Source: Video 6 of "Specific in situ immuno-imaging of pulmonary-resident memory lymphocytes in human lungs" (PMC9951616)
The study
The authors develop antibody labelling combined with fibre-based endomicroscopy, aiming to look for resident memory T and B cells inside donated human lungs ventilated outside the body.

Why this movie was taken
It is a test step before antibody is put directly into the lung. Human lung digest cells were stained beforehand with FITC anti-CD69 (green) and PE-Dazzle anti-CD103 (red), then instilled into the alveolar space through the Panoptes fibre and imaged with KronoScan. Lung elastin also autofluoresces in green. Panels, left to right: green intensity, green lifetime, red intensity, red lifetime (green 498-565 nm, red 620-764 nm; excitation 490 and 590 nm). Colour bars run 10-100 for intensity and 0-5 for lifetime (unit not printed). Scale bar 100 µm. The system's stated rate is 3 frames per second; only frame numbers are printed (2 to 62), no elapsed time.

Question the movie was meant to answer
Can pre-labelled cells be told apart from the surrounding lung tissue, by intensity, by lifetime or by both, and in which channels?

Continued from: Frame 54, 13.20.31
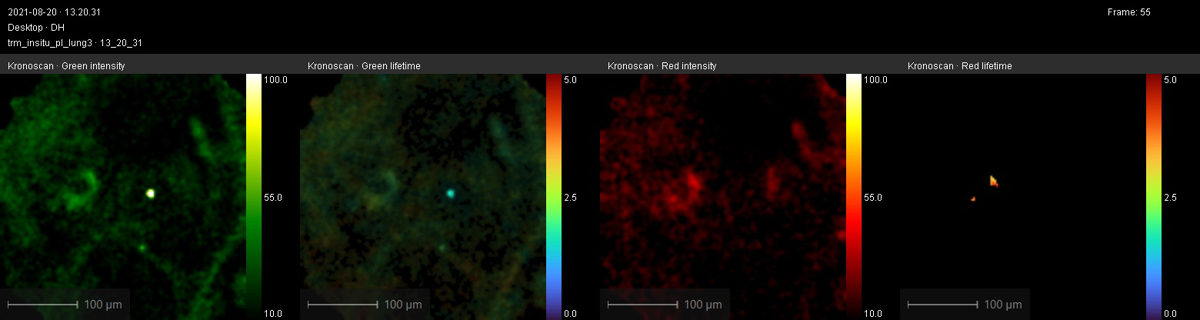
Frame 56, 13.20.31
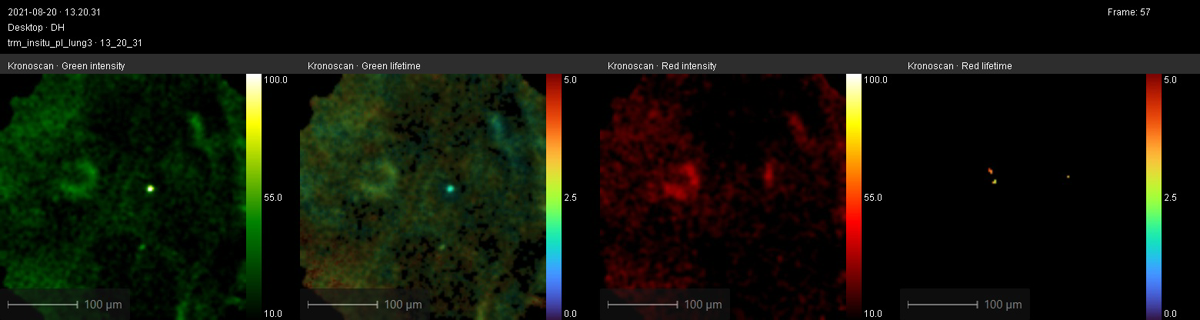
The alveolar wall slides a fourth time, and the bright loose cell, presumed CD69-labelled, goes partway with it. The ring moves about 4 µm and then 11 to 12 µm, again about 14 frames, or 4.7 seconds, after the previous slide. Four evenly spaced slides, near 13 per minute, make ventilation the most likely driver. The loose cell holds still in the first frame and then moves about 7 µm the same way, back to the place it held in the previous slide. The fixed cell does not follow, which again points to contact with the fibre tip. The loose cell's partial following suggests drag by alveolar fluid or weak contact with the wall, so it was not firmly lodged against the fibre.

The loose cell also shrinks and dims slightly as elastin strands fade, consistent with a small depth change, and its lifetime lengthens from about 1.55 to 1.7. The fixed cell reads nearer 2.3, overlapping the ring. The tissue's brighter lifetime display is probably scaling again.

Neither cell shows clear CD103; specks of red lifetime stay on the ring and elongated patch.

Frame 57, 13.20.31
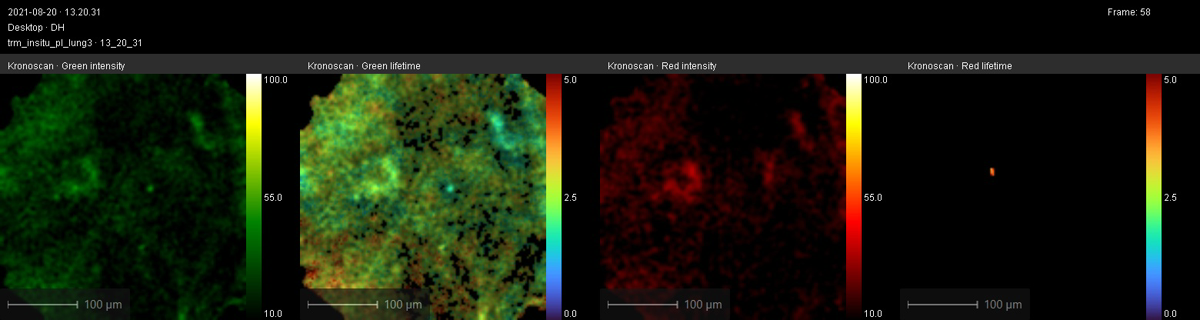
The loose presumed CD69-labelled cell slips out of best focus without moving sideways. Within one frame its green signal falls from the top of the scale to about the ring's level, while the fixed cell keeps its position and the ring, displaced by the latest slide, shifts only about 3 µm. The tissue dims only slightly, so a small depth change of the loose cell, probably in alveolar fluid while the wall is displaced, fits better than sideways sliding. Bleaching this abrupt is unlikely.

The cell's lifetime lengthens only a little, to about 1.8, against about 2.3 for the ring, and a faint halo of similarly short lifetime, probably its blurred FITC light, surrounds it. Here lifetime still marks a cell that intensity barely does, although the contrast shrinks as tissue light makes up more of the signal. The fixed cell, at about 2.4 to 2.5, has lost that contrast altogether.

The tissue's brighter lifetime display is again mainly scaling. Neither cell shows clear CD103; red lifetime is down to one speck on the ring.

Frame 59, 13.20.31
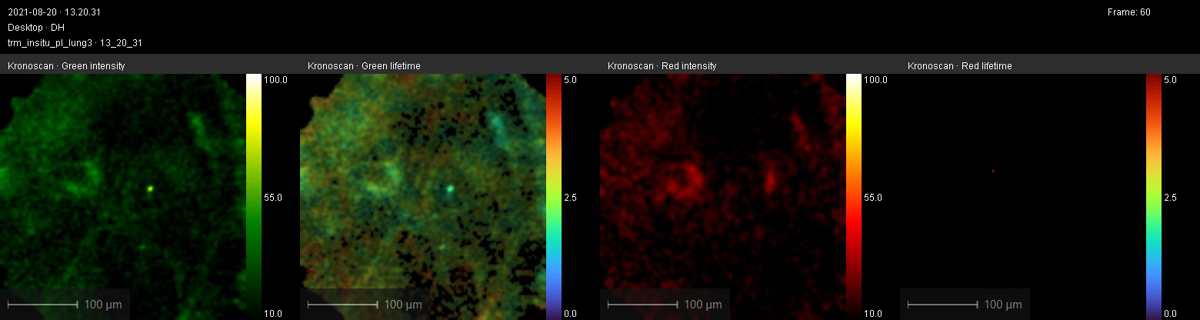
The loose presumed CD69-labelled cell comes back toward best focus in two steps, over about two-thirds of a second at the stated rate. Its green signal rises from about the ring's level to well above it while its position stays the same, and this recovery rules out bleaching as the main cause of the dip. A small depth change, perhaps in alveolar fluid, fits best, because the ring moves only a few micrometres, still near the far end of its slide, and does not brighten with the cell.

The cell's lifetime stays at about 1.9, so its short decay had identified it correctly even while dim. That decay is not unique, however: the rod-like structure near the field edge reads about the same, and its elongated shape and red signal set it apart.

The fixed cell brightens briefly and fades again, near 2.3 to 2.5. Neither cell shows clear CD103, and the remaining red lifetime is a vanishing speck on the ring.

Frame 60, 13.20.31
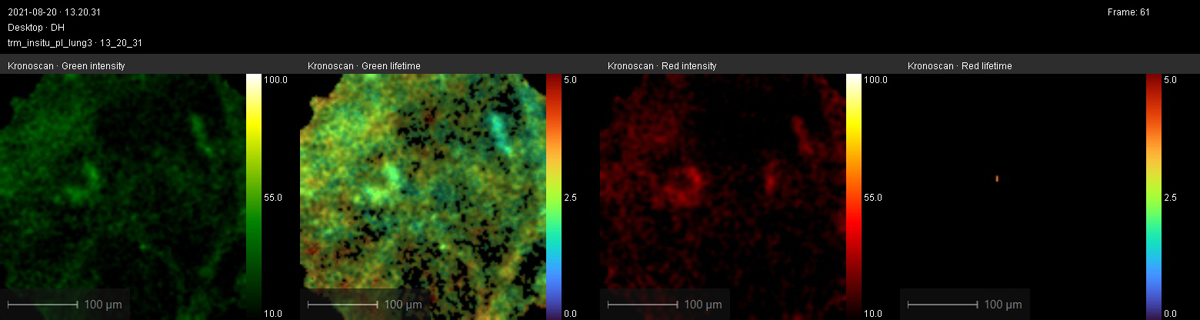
The loose presumed CD69-labelled cell leaves the detected depth within one frame, and the alveolar wall slides back in the same frame. The ring recovers about 6 µm, while the fixed cell keeps its place. This is the same point in the cycle at which the loose cell vanished after the earlier slides, so its loss again fits breathing-driven motion in depth better than bleaching. A diffuse patch with a lifetime of about 2.05, slightly shorter than its surroundings but no brighter, remains around its former site. This may be the cell's own blurred FITC light. One frame cannot show whether it has gone for good.

Its loss leaves only the fixed cell, barely brighter than tissue and at about 2.3 to 2.4, overlapping the ring at about 2.2. The short-decay rod-like structure also persists, so neither green brightness nor lifetime alone singles out a labelled cell here. The tissue's brighter lifetime display is again mainly scaling.

CD103 remains undetected on the fixed cell; the only red lifetime, about 3.5, is a speck on the ring.

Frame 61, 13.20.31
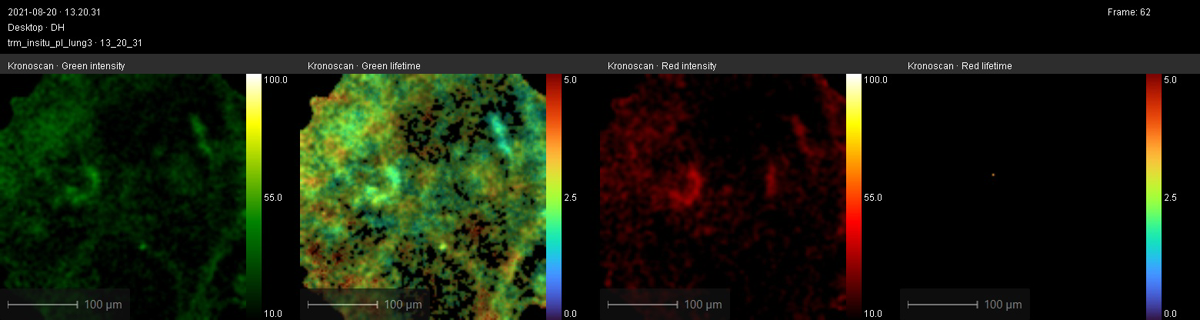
The loose presumed CD69-labelled cell stays out of the detected depth for a second frame as the alveolar wall settles back, so its loss was not a single-frame dropout. The short-lifetime patch at its former site is fainter and merges with its surroundings, probably because the cell has moved still farther from focus. Other tissue nearby reads almost as short, so calling that patch the cell's blurred FITC light is now less secure.

The fixed cell holds its place while the ring shifts another 2 to 3 µm. It is slightly clearer, as are the elastin strands near it, but reads about 2.5, overlapping tissue.

The movie thus ends with a partial answer: green intensity and lifetime together pick out a well-focused, bright cell, but a dim one is recognisable mainly by its compact shape. CD103 was never clearly detected on either cell, and red lifetime ends as a vanishing speck on the ring, so red separation remains untested here.

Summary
Elastin fibres in the alveolar walls and airspace openings give distal lung its recoil, and they autofluoresce. Cells stained outside the lung and instilled into the airspace should stand out against this tissue if antibody dye dominates their signal. Times assume 3 frames per second, counted from frame 2.

At the start, two compact, presumed CD69-labelled bodies lay close together, bright and with lifetimes of about 1.5 to 1.7. The alveolar wall then slid fast and returned slowly four times, by about 14 to 24 µm, around frames 15, 28, 43 and 57 (about 4, 9, 14 and 18 s). That spacing, near 13 per minute, fits ventilation; explanted human lungs imaged this way elsewhere were ventilated at 12 breaths per minute [PMC7485201]. One body kept its place through every slide, so it was probably held against the fibre tip, and it faded steadily. The other was lost as the first slide began, appeared during every slide and was lost as the wall returned. After the third slide it also came back, and it then held one place for about 3 s before the fourth. By frame 62 (20 s) it was gone again. It is probably one cell moved in depth by the breathing wall and its fluid, though its identity across absences is unproven.

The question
The movie answers this partly. In green, well-focused bodies separate from tissue by both intensity and lifetime: about 1.5 to 1.9, against about 2.2 for the ring and 2.5 for elastin strands, clearest in frames 2 and 55. The contrast depends on brightness: both bodies' lifetimes lengthened as they dimmed, probably because tissue light then made up more of the signal. The fixed body went from about 1.7 to 2.4 and by frame 62 was recognisable mainly by compact shape. Neither measure suffices alone. The bright edge structure in frame 16 matches a cell in brightness but reads about 2.4, whereas the rod-like branch, at about 1.8 to 2.0, overlaps a moderately focused cell.

In red, intensity and lifetime (mostly 3 to 4.5) mark the ring and elongated patch. The loose body showed at most a trace of red when brightest, which could be FITC spill-over, so separation of CD103-labelled cells remains untested here. In a companion recording of pre-labelled cells (Supplementary Video 7), a body bright in both channels had red lifetimes near 2 to 2.5, below the tissue values seen here, so red lifetime may well separate them. This movie has no unlabelled-cell control to confirm identity.

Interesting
First, both bodies respond differently to the rhythmic wall motion: one ignores it, while the other comes into view with it. This could mean fibre adhesion versus a cell carried by the wall or alveolar fluid. I am fairly confident of fibre contact and of a periodic wall movement, less of how the loose cell is carried. Recording airway pressure with the images, pausing the ventilator and repositioning the fibre would test this. If it holds, counting cells from single frames would miss some of them.

Second, CD69 signal without detectable CD103 could indicate CD69+CD103− memory cells, known among human lung CD4 T cells, or recently activated cells. Confidence is low, because weak red detection, macrophages or dye aggregates could look the same. Flow cytometry of the same suspension, CD3 co-staining, single-stained controls and isotype controls would help.

Third, the fixed body lost more than half its green signal while its lifetime rose towards tissue values. Bleaching of FITC over a constant tissue background would produce both, but slow defocus could too, and its brightness also followed the wall's position. Varying the laser power, or pausing illumination, would separate these.

